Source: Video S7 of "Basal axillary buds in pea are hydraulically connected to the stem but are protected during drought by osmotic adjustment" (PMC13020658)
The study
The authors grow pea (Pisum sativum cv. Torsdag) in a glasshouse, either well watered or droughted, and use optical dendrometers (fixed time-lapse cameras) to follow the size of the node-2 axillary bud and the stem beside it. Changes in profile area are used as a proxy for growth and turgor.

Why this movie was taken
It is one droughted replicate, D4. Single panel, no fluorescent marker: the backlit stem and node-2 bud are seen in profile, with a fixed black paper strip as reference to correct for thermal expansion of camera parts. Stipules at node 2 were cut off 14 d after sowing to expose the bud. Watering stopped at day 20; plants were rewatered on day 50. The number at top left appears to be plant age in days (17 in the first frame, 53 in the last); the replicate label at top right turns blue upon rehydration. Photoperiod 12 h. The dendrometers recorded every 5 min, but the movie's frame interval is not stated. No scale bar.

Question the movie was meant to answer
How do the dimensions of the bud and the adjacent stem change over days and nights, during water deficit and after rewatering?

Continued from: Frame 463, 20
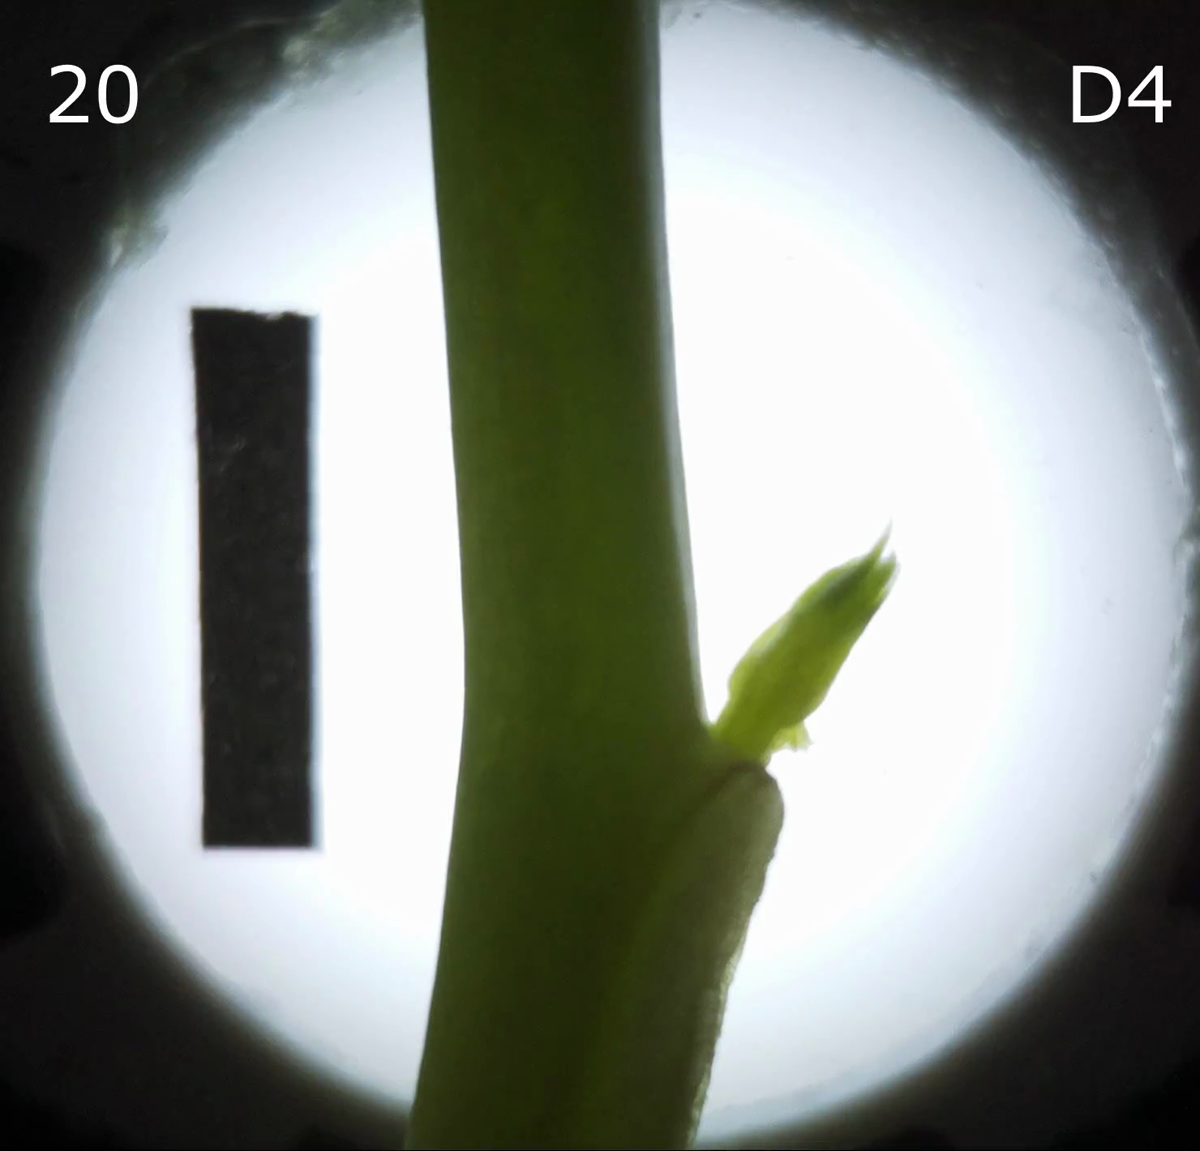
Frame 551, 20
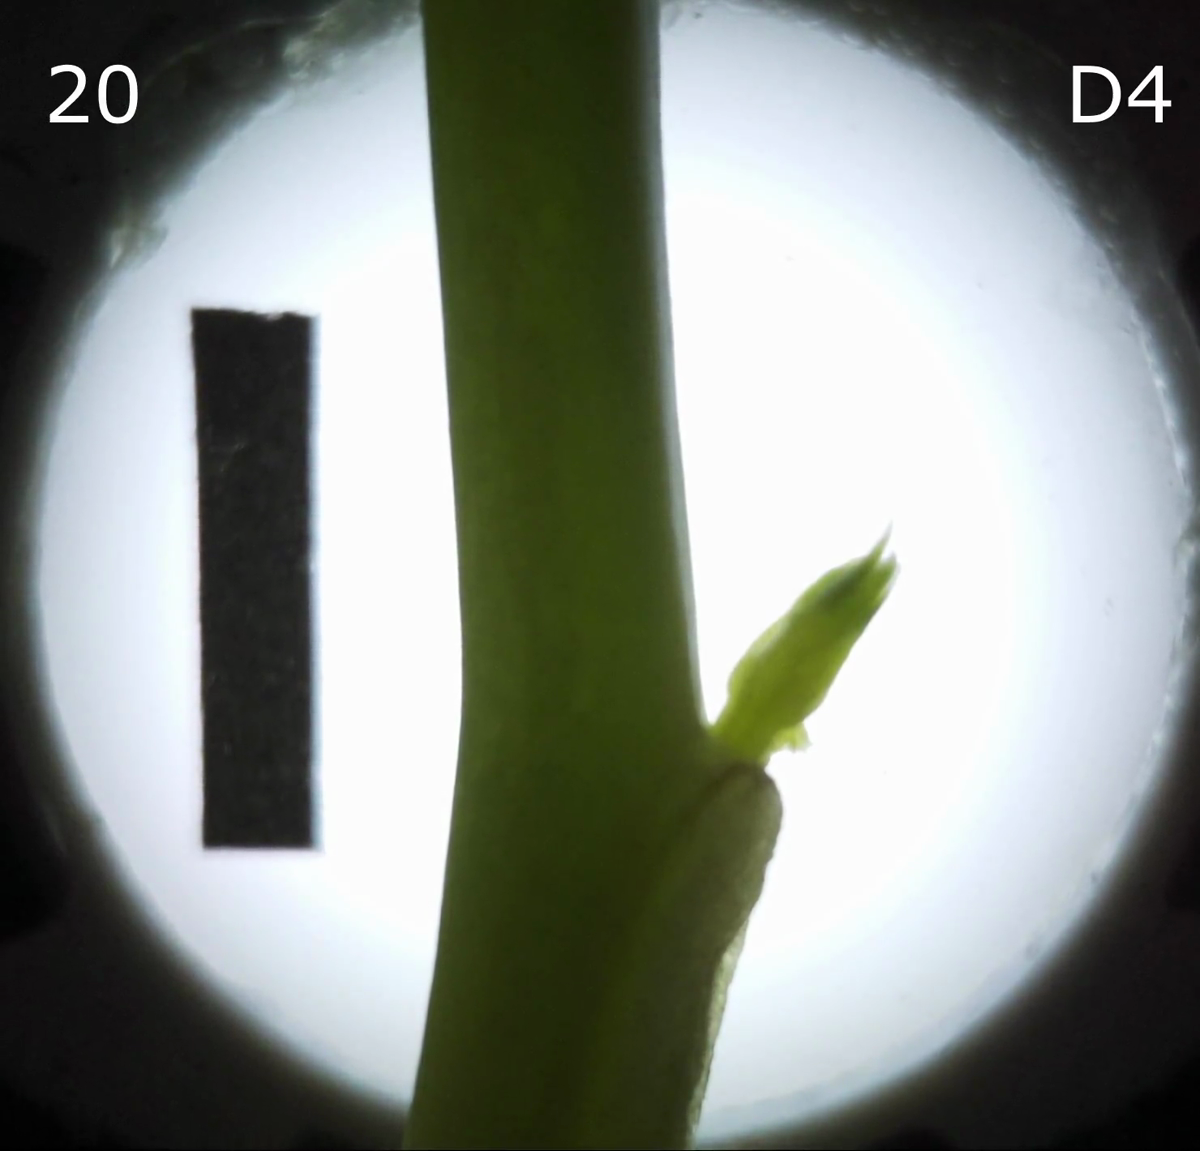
On the day watering stops, the stem and bud both give up a little water by day and regain it by evening. The stem narrows by about half a percent in the warm hours, then swells to finish about half a percent wider than it began. The bud contracts by one to two percent and recovers most of it, keeping its length and closed leaf tip. Both are moving with daytime water demand, and residual pot water probably still meets it.

The clearest change is in the cut base below the bud: its lower free margin draws inward and exposes a paler rim. Because its turgid neighbours do not lose size, this is probably local drying or curling of wounded tissue rather than whole-plant water deficit, and it should not be counted as bud or stem shrinkage.

The stem's net gain fits slow radial growth continuing for now. Drought has begun as a treatment, but not yet as a lasting loss of turgor.

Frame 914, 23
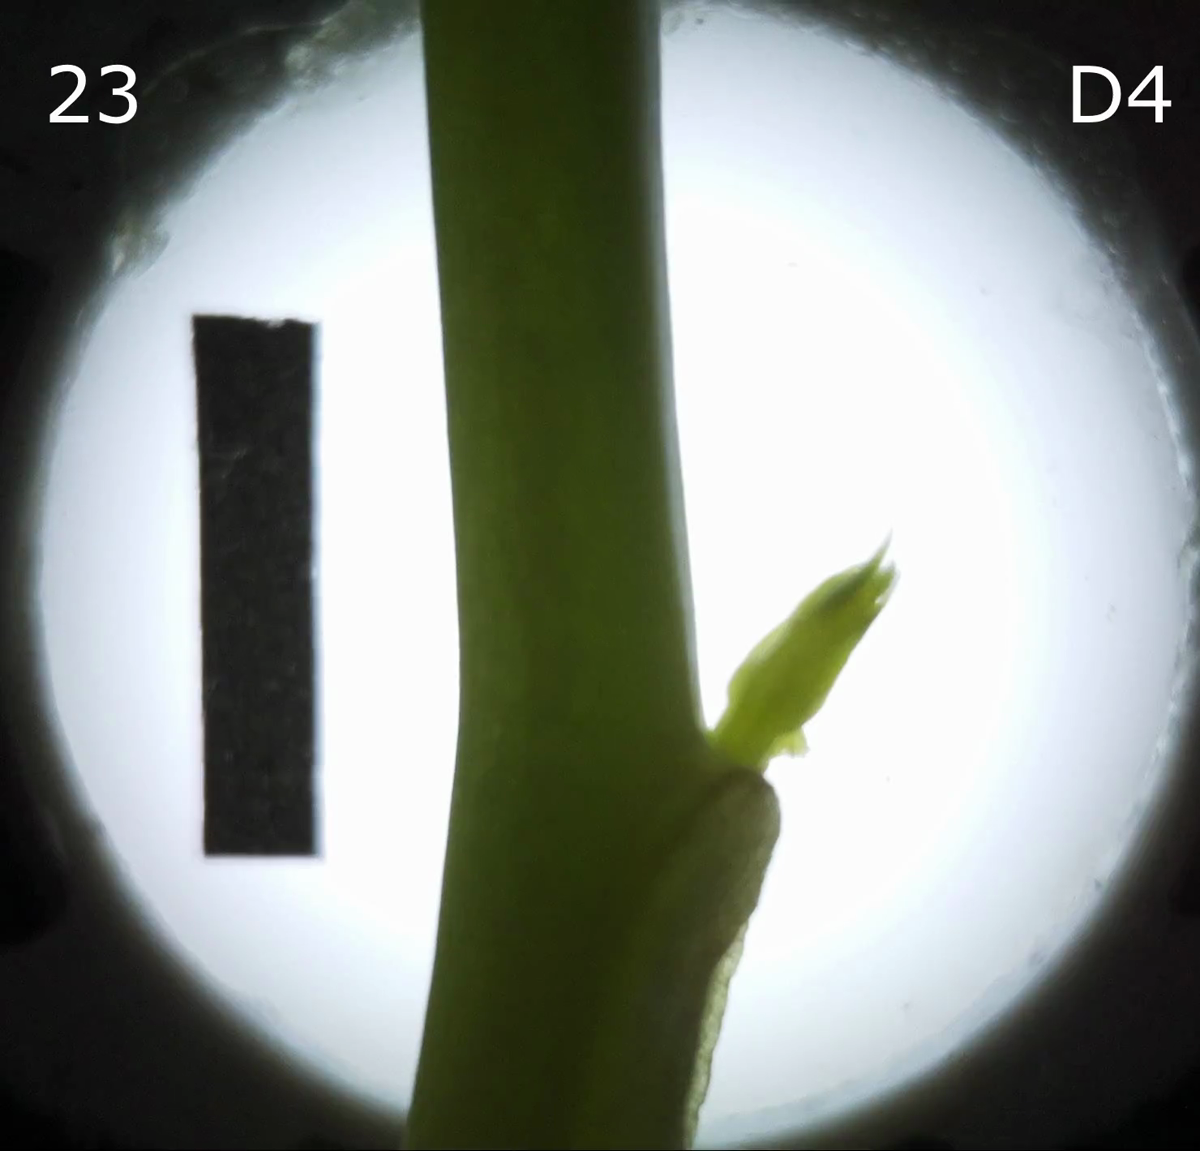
Three days after watering stopped, the stem is still thickening, so water left in the pot probably still meets most of the plant's demand. Compared before dawn each day, it gains about half a percent a day, on top of a daytime dip of about half a percent. Slow radial growth would explain that, since refilling alone would not keep raising the nightly maximum.

The bud does not share the gain. It returns each night to almost the same size and contracts by one to two percent by day. It is in such a daytime contraction at the end of this stretch, about noon to early afternoon of day 23, which probably accounts for a slightly smaller outline. Bud, node and strip sit lower together, which is camera movement rather than drooping.

A clearer gap between the bud's leaf tips and a slightly more translucent body could mean small leaf movements, drying at the tips or early loss of chlorophyll. The bud's failure to grow out despite its nightly recovery still fits restraint by the main shoot. The cut base keeps its drawn-in, pale-rimmed margin.

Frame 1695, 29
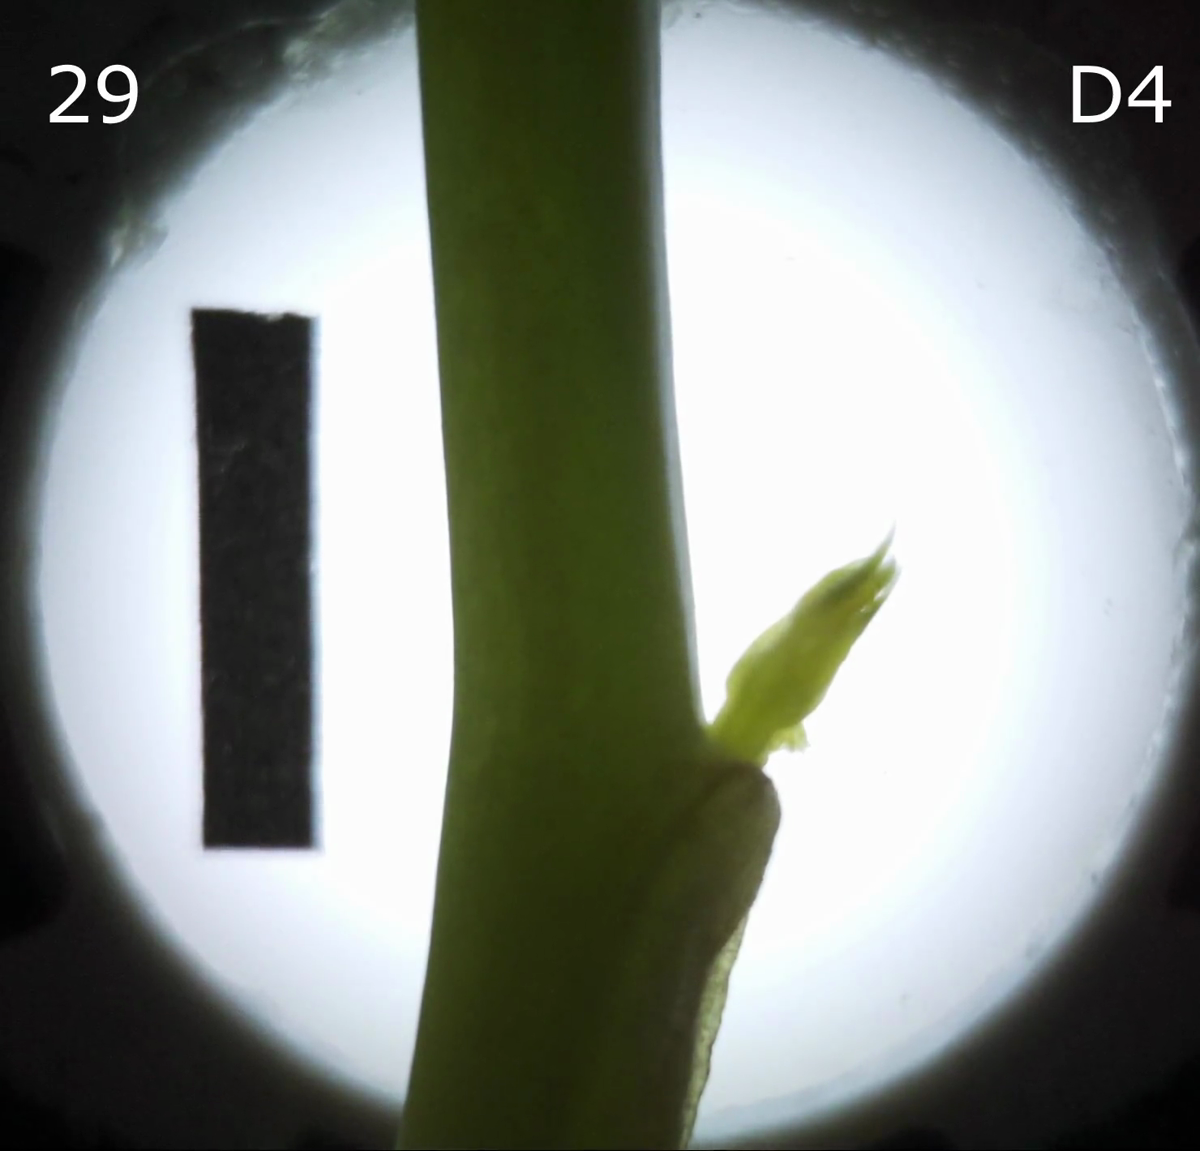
Nine days after watering stopped, the stem keeps thickening while the bud begins to lose a little size. Compared before dawn, the stem gains nearly two percent between days 23 and 29 while the reference strip barely changes. Slow radial growth is the likeliest cause, because a continuously watered plant in the same study (W5) thickens steadily over the same days, so the trend need not reflect drought.

The bud's pre-dawn profile falls by about four percent. It also transmits more light, its flanks look more contoured and its leaf tips slightly more separated. Some loss of water, some loss of chlorophyll, or reserves moving out of a resting bud could each contribute. Bud and strip rise together, so there is no elongation.

Both organs cycle each day: the stem narrows by about half to three quarters of a percent in the warm hours and the bud by about two percent, with recovery at night. Transpiration therefore already draws on tissue stores, but the nightly refilling is still complete in the stem.

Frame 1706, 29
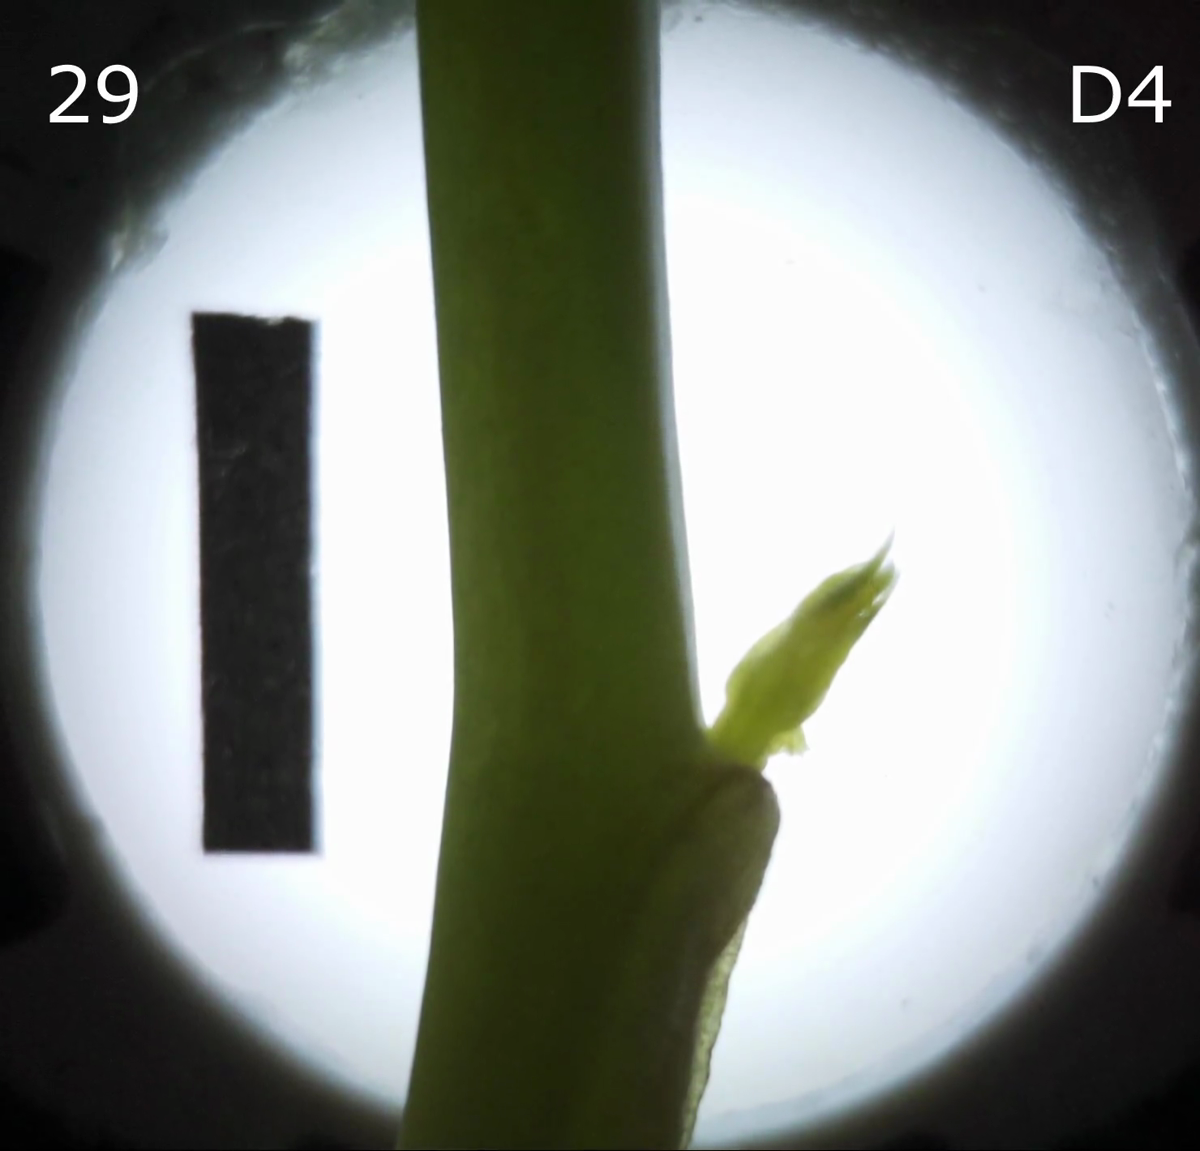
The morning draw on stored water begins: within about two hours the bud gives up between one and two percent of its profile and the stem narrows by about half a percent. Bud, node and reference strip drop together as the camera warms, which marks the change from night to day. The shrinkage itself is not camera drift, because the strip does not shrink.

This is the time when stomata open and transpiration should exceed what the roots deliver at once, so xylem tension rises and pulls water from living tissue. The bud responds as promptly as the stem, which suggests that it is hydraulically connected to the stem's xylem.

The bud keeps its contours, its leaf-tip gaps do not widen, and the cut base is steady. The loss is therefore a small fall in turgor rather than wilting. The bud shows no outgrowth, and restraint by the main shoot remains a sufficient explanation.

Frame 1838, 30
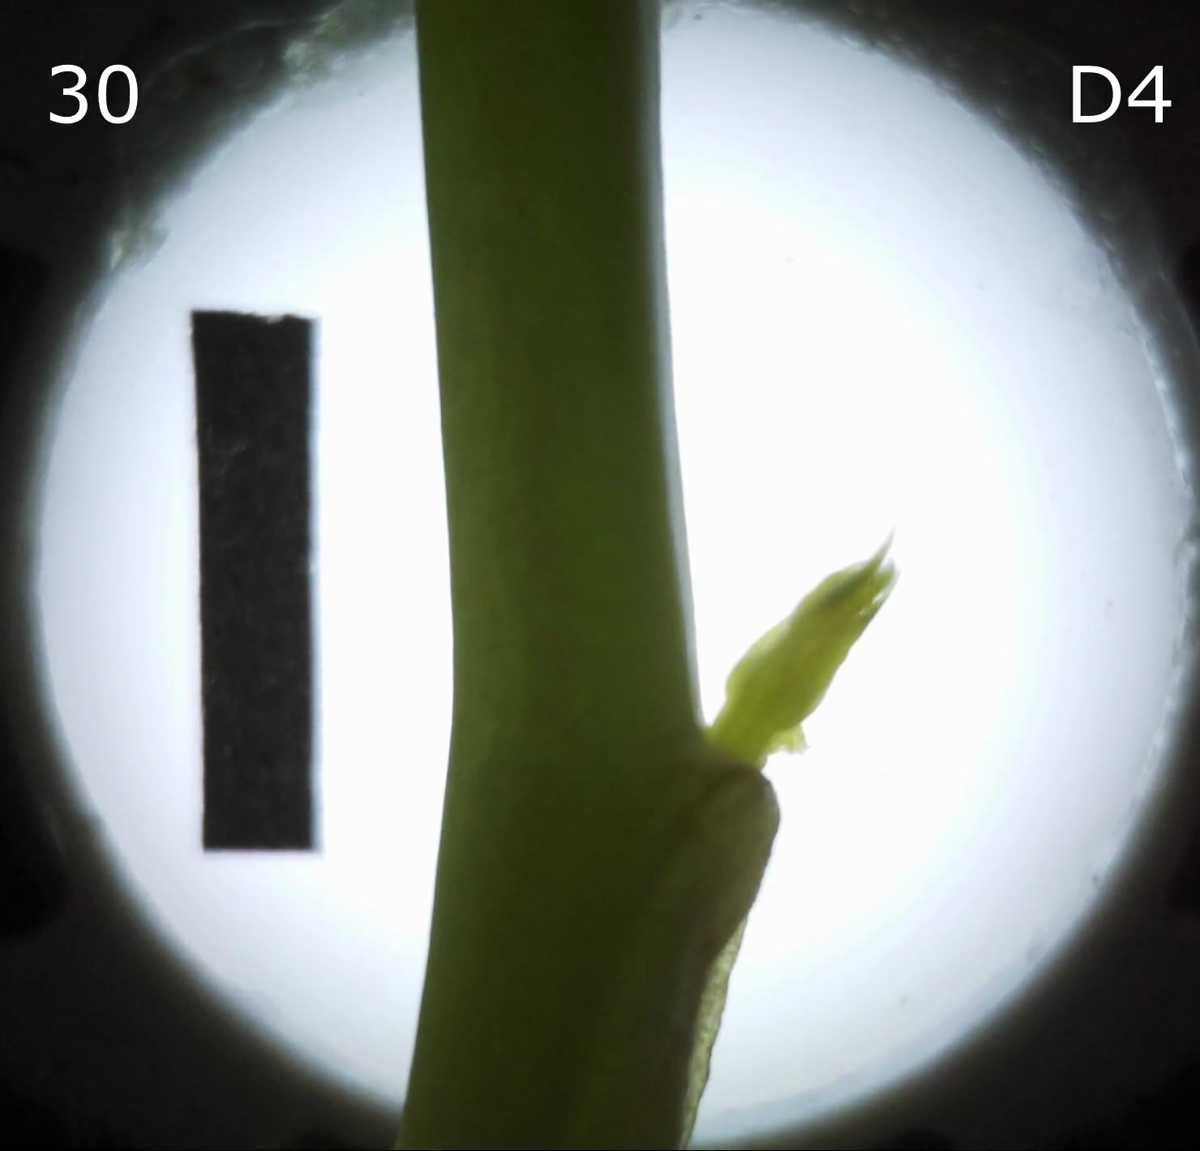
The stem and bud complete a full shrink-and-refill cycle into day 30, ten days after watering stopped. The stem narrows by a further half percent or less by midday, refills overnight to a width slightly above the previous night's, and is just starting to narrow again at the end. The bud follows the same course, swinging by about two percent, and keeps its contoured outline and the small gaps between its leaf tips.

The interval lasts nearly a day, from one morning to the next. By day the shoot must be losing water faster than the roots replace it, and at night uptake makes good the deficit. The drying soil can evidently still refill the stem completely in the dark, so the deficit is daily rather than cumulative. Stomata may be partly closed, but the profile cannot show this.

The bud uses the night to recover its size, not to expand beyond it, so its restraint continues.

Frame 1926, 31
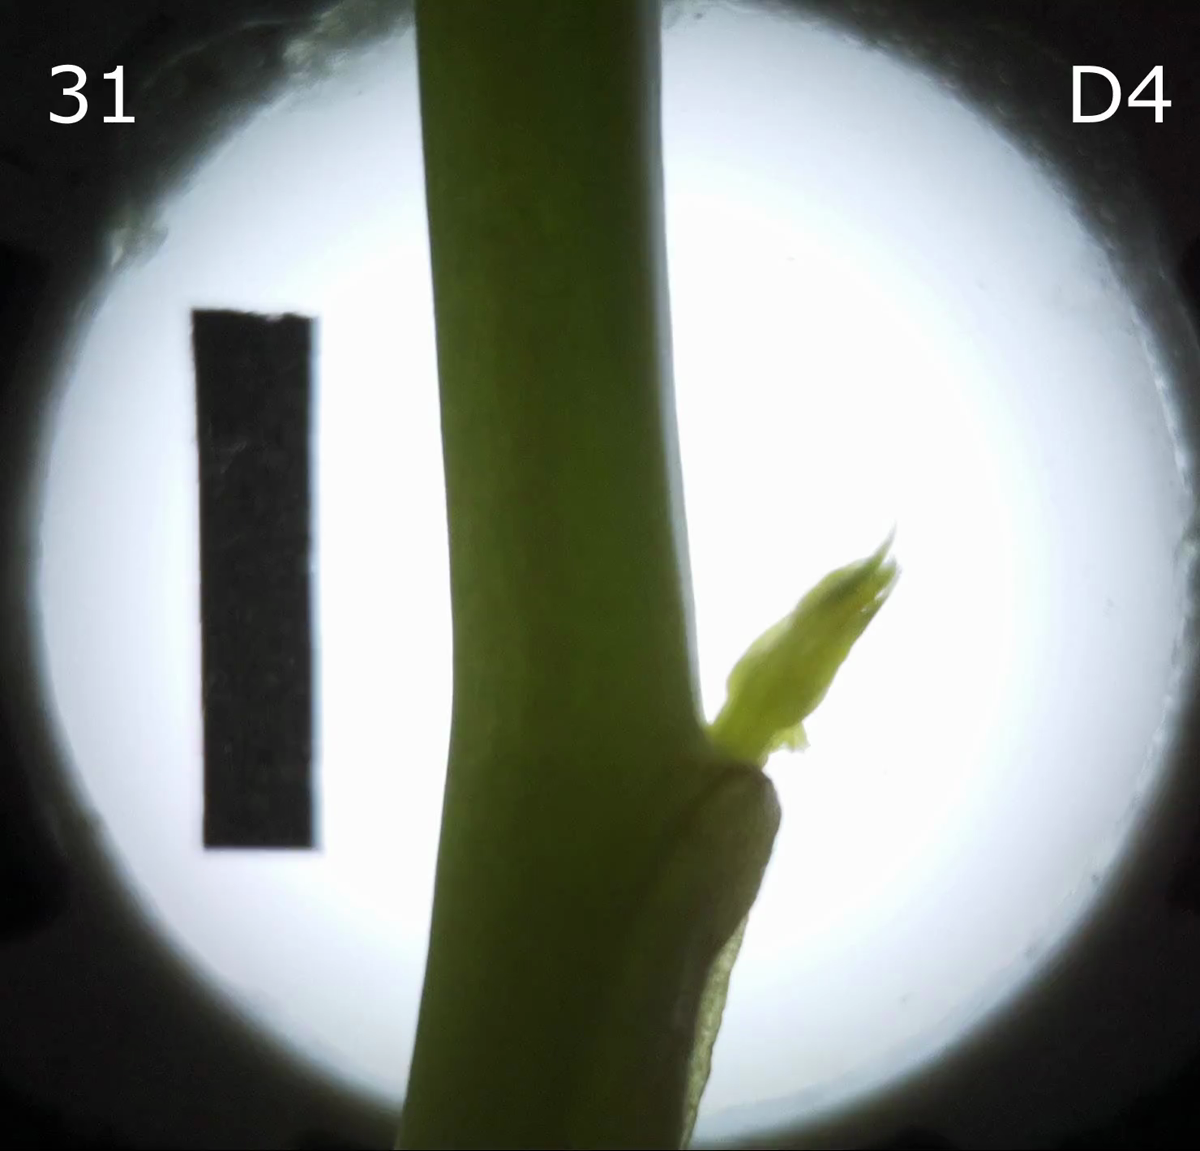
The stem and bud shrink through the middle of day 30 and refill by the evening, ending larger than they began. The stem dips by about half a percent, then swells by about one percent, reaching the greatest width it has shown so far. The bud contracts slightly and regains about two percent, with its contours and leaf-tip gaps unchanged. Part of the bud tip's rise follows the reference strip and the rest matches this recovery of size, so it is not elongation.

The stretch covers daylight and evening, which explains the order: transpiration draws on tissue water first, and uptake overtakes it as demand falls. Recovery is already well advanced before the day count turns over. Soil water therefore still refills the stem, and slow radial growth probably adds the small excess.

The bud stays restrained, with its daily losses made good and no sign of wilting.

